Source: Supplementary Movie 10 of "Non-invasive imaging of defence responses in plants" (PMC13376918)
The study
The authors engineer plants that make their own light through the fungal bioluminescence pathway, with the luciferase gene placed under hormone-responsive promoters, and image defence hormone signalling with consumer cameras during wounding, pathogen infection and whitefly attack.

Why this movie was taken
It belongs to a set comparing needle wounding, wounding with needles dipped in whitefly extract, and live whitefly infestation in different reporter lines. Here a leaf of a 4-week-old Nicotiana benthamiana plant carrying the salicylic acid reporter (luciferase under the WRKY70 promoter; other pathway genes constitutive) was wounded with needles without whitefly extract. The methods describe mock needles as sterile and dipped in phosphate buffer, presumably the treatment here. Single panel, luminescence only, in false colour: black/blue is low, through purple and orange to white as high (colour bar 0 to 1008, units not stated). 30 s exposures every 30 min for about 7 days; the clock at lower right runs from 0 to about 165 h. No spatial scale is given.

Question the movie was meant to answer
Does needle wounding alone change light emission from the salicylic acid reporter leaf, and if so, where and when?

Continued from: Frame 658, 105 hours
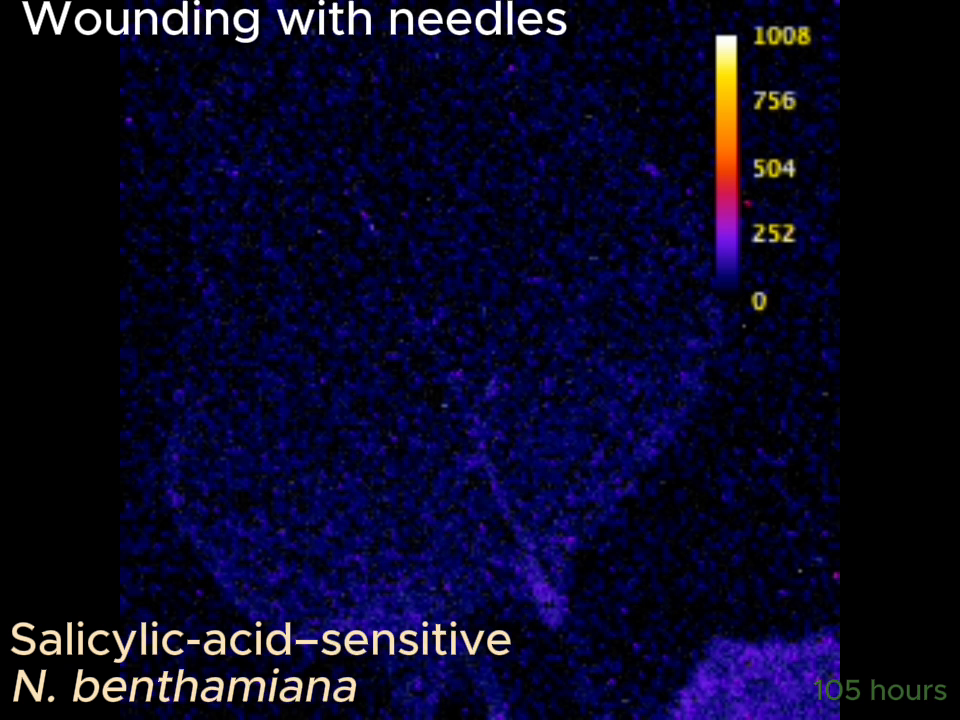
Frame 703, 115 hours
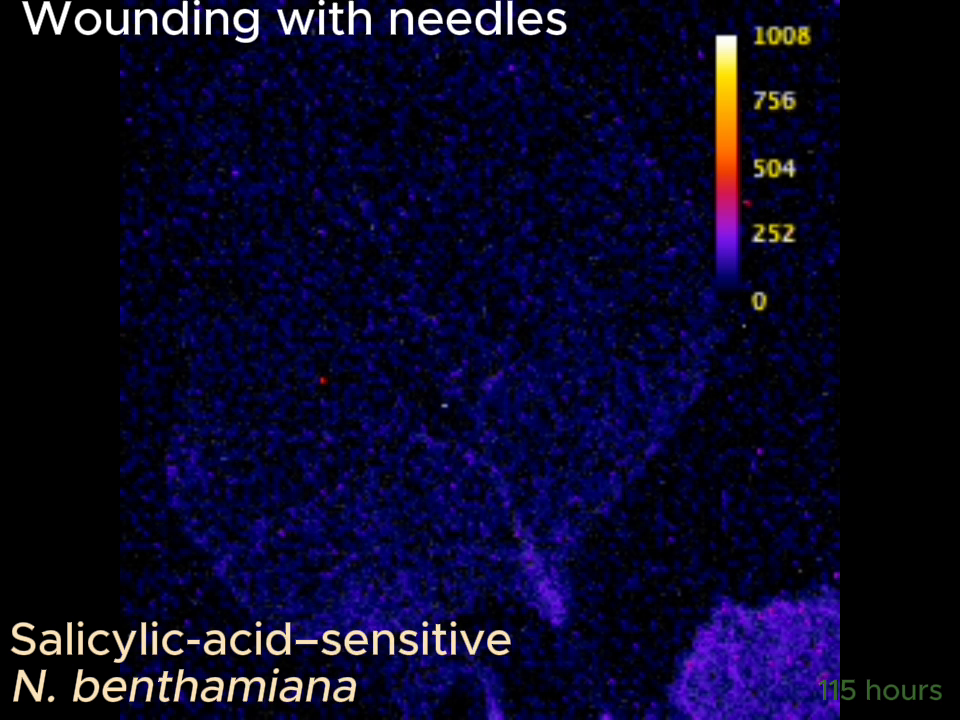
The wounded leaf and its neighbour hold their recent gain together, and no salicylic acid response spreads through the blade by 115 hours. The midrib base stays at its higher level and remains the leaf's brightest tissue. The midrib's distal streak is recognisable for most of the interval, then sinks towards the noise, as does the focus beside the midrib, which is within their usual flicker. A sharp pinpoint in the blade has kept the same place in the field since the start while the leaf moved, so it is a camera defect.

The neighbouring leaf stays withdrawn at first, then re-enters from about 110 hours, fastest at the end, with a rounded edge. Its visible tissue is near the brightest it has been, but changes little as it swings, so angle is not the main control of its brightness. This high, shared with the midrib base, comes about a day after the one near 90 hours, and the constitutive leaf of the companion movie peaks at the same time. Three such highs strengthen the case for a daily change in luciferin supply or general physiology.

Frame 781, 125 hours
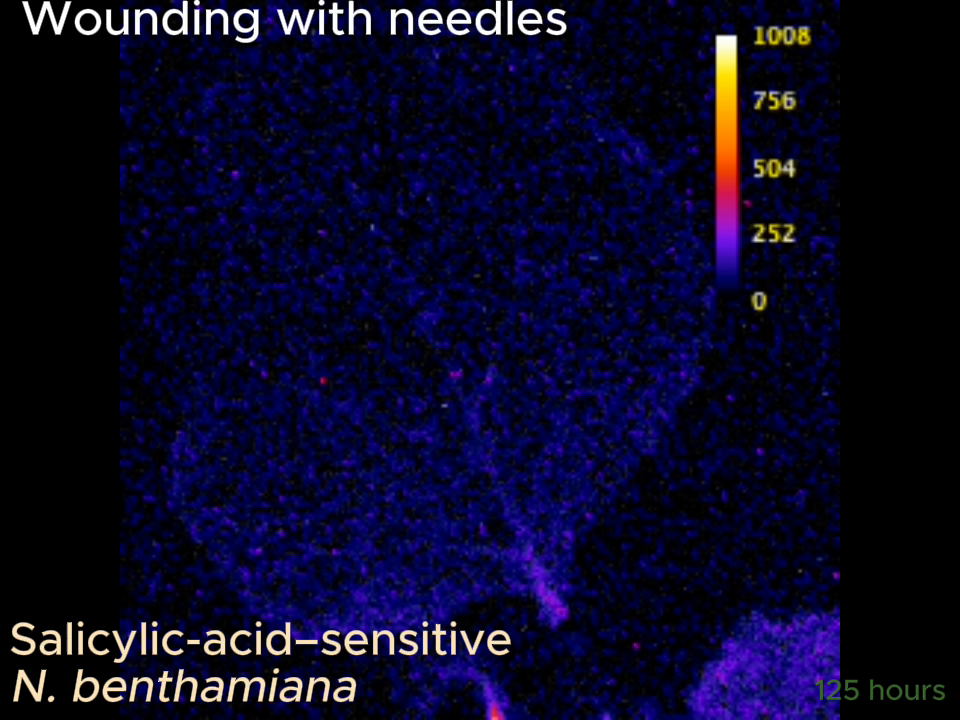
Reporter output is now rising outside the wounded blade, in a narrow, curved piece of tissue below the leaf base that is probably a petiole or stem segment. Its faint arch has been in place since early in the movie; it gains a brighter core by about 120 hours and reaches mid-scale by 125, making it the strongest tissue source in view. Because it brightens where it already lay, accumulating luciferase or luciferin fits better than bright tissue moving into view. In a companion movie of a growing plant of this reporter line, the shoot centre, petioles and main veins are also the brightest tissues, and shoot tips glow strongly in another autoluminescent line (PMC7164954), so development is as plausible as salicylic acid. Onset five days after puncture makes a direct wound response unlikely.

The wounded leaf shows no spreading response: its midrib base stays bright and climbs a little at the end, while the distal vein flickers. The neighbour withdraws after about 120 hours and its tissue dims slightly from its high near 115, a second coordinate of the daily ebb already seen near 100.

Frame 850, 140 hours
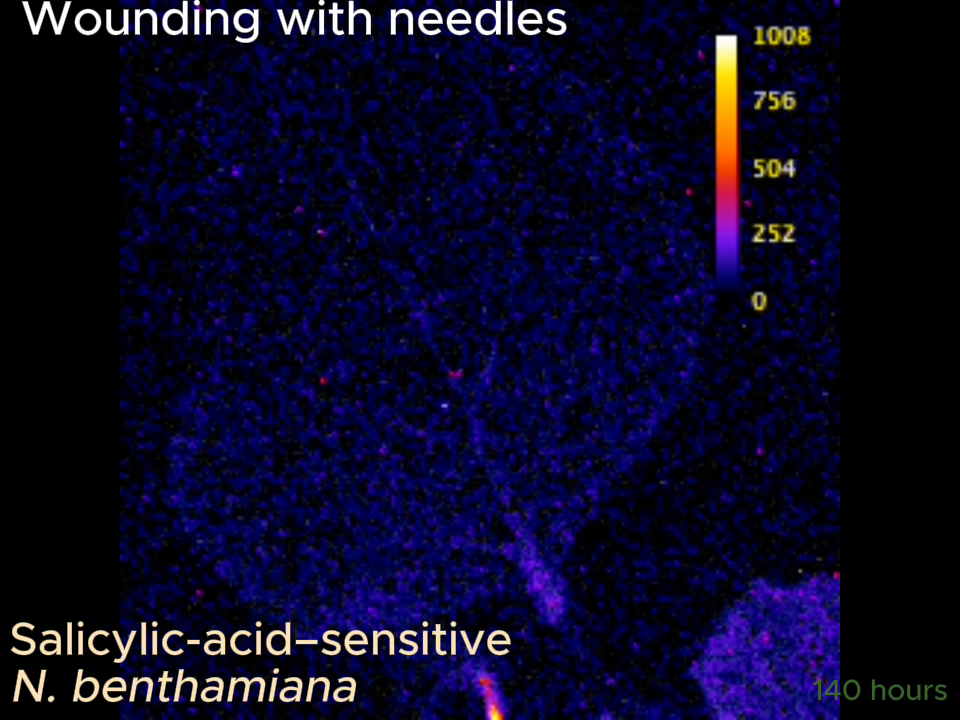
The tissue below the leaf base, probably a petiole or young stem, raises its output further, reaching the upper part of the scale by about 135 hours and still climbing at 140. The glow occupies more of its length while the faint hook at its end straightens, so growth or movement accompanies accumulating luciferase or luciferin. Light alone cannot separate WRKY70 activation from richer precursor supply.

The wounded leaf's midrib base and basal half are brighter near 132 to 135 hours than in the days before, and its venation stands out: the midrib runs far into the blade to the old upper streak, and faint lateral veins branch from it. The focus beside the midrib lies on one of these laterals. The laterals come and go in single exposures but persist when several hours are summed. This pattern fits anatomy and phenylpropanoid-rich vascular tissue better than a response spreading from punctures. The midrib base, the blade and the neighbour then dim together by 140 hours. The constitutive leaf of the companion movie peaks near 137, so a daily cycle probably shapes this pulse.

The neighbour re-enters from about 130 hours, sooner after its last return than before, so its swing is irregular.

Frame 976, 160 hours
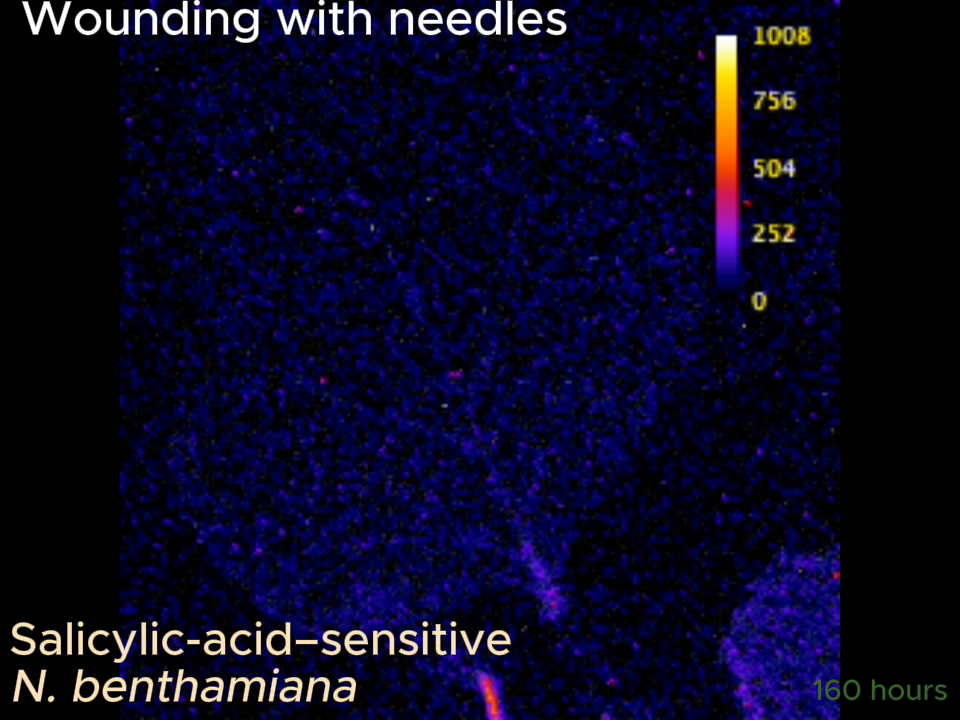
The bright tissue below the leaf base, probably petiole or young stem, reaches its peak and then declines. It continues to brighten until just after 150 hours, with its core at the top of the display scale, so the apparent plateau partly reflects clipping. It then falls within about ten hours to just below mid-scale, with little change in position. Lower WRKY70-driven luciferase, once existing enzyme turns over, or a smaller luciferin supply could explain this, although the segment leaves the field and its brightest part may lie outside it. The rise and fall look like a slow, local episode, developmental or hormonal, with nothing tying it to the punctures.

The neighbour and the wounded leaf follow another course: the neighbour dims by about a fifth or more until near 148 hours and then steadies, and the midrib base shows a small dip and recovery. The stem segment brightens through that dip, so its episode has its own cause on top of the shared daily pulse. The midrib remains traceable into the blade until about 155 hours, then its distal part sinks into the noise. No response spreads from any focus. The neighbour's outline slowly changes shape and its visible area shrinks slightly, a weak movement compared with its earlier swings.

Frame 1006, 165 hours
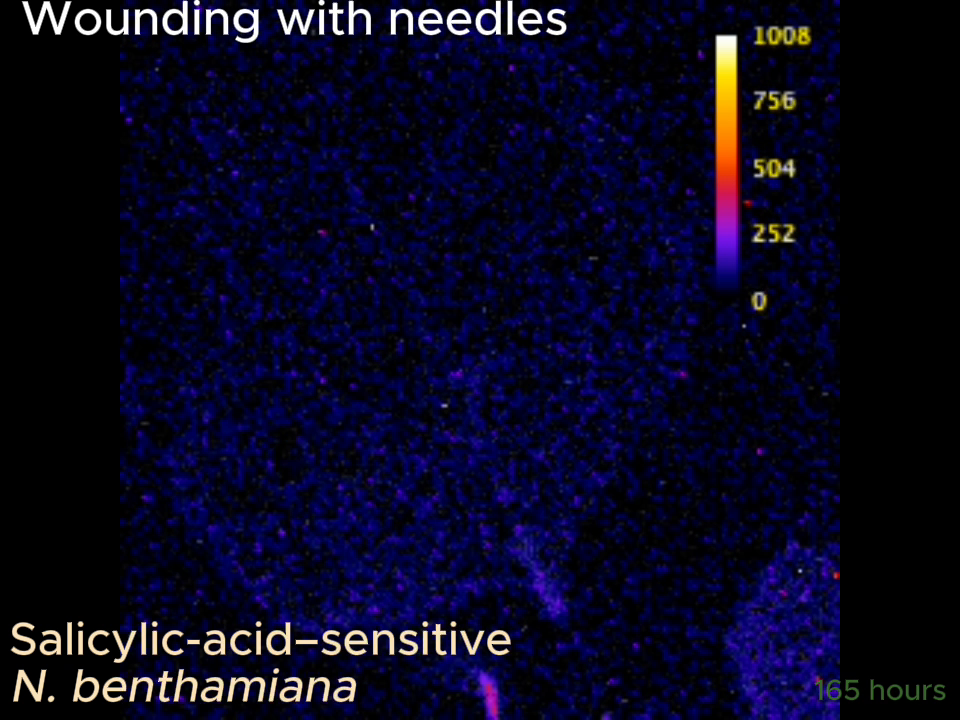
Most visible tissue is now giving less light. The segment below the leaf base, probably petiole or young stem, falls steadily from near mid-scale to clearly below it while barely moving, so real loss of luciferase or luciferin is more likely than a change in position. The wounded leaf's midrib is briefly traceable into the blade just after 160 hours, then shrinks to a fainter base, and the focus beside it flickers near the noise. The neighbour dims modestly with its edge nearly still.

A downward phase of the daily pulse, ageing or shrinking precursor supply could each contribute. Lower camera sensitivity is unlikely, because the noise outside the plant is unchanged. In the companion movie of the constitutive line, lamina light falls to about a third over the week, so emission can decline without any change at the WRKY70 promoter.

Over the week, this leaf shows no lasting, leaf-wide or spreading salicylic acid response to punctures. The foci that rise at 10 to 20 hours may be small, transient wound responses, as their timing matches the extract-pricked leaf, but without marked punctures or an unwounded control that remains unproven, and weak induction below the noise cannot be excluded.

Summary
The leaf's constitutive fungal enzymes turn caffeic acid into luciferin, and luciferase under the WRKY70 promoter oxidises it. Light therefore reports promoter activity combined with substrate and oxygen supply. At 0 hours the leaf emits from only a few compact spots above a near-dark blade. Some fade, while new foci develop over 10 to 20 hours and the brightest, near the upper margin, climbs towards the top of the scale at about 20 hours. These foci largely wane by 50 hours. Emission then becomes anatomical: from about 45 to 65 hours the basal blade rises roughly fourfold above background with the midrib and petiole junction, while the distal blade hardly changes; lateral veins become traceable later, clearest near 130 to 135 hours. A neighbouring leaf, faint at first, brightens from 48 hours and again by 90. The wounded leaf and neighbour also wax and wane together, with highs near 62, 90, 112, 135 and 157 hours. The strongest late activity is a probable petiole or young stem, which climbs from 115 hours to a peak just after 150 and then falls. By 165 hours all these tissues are dimmer.

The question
The movie answers this partly. Needle wounding is followed by no strong, lasting or spreading emission across the leaf; frames at 55, 85, 115 and 165 hours show weak light confined mainly to veins, base and margins. Small foci that rise at 10 to 20 hours and wane by 50 could be local wound responses. Their timing matches the more numerous, often brighter foci in the companion leaf pricked with whitefly extract, while punctures in the constitutive line are dark holes without clear bright rims at that stage; this favours local promoter activity. They still cannot be assigned to wounds, because punctures are unmarked, there is no pre-wound frame or unwounded control, and the 0-hour frame already contains spots. The basal, vein, neighbour and stem signals do not follow a puncture-like pattern. Induction below the noise, or brief induction between exposures, cannot be excluded.

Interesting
First, light in separate tissues pulses about once a day. The constitutive line in the companion movie peaks at similar times, near 64, 88, 112, 137 and 161 hours, so luciferin supply or general physiology is a likelier source than WRKY70. I am fairly sure of the shared timing, but not whether a clock or room conditions drive it. Image both lines in constant conditions and measure caffeic acid and luciferase through the day.

Second, the probable petiole or young stem rises from 115 hours and peaks just after 150, through a dip in other tissues. The rise and fall are clear, though the peak is clipped and the segment leaves the field; tissue and cause are unsure. In a companion movie of a growing plant of this line the shoot centre, petioles and main veins are also brightest, so development is plausible. Image unwounded plants in full view and measure luciferase mRNA and salicylic acid.

Third, the basal blade and neighbour brighten from about 48 hours while the constitutive leaf declines, which hints at promoter activity unrelated to puncture sites. Tilt and plant-to-plant differences remain possible. The neighbour also swings irregularly, withdrawing most near 80, 111 and 128 hours. Feed luciferin, compare luciferase protein in basal and distal blade, and track leaf angle.

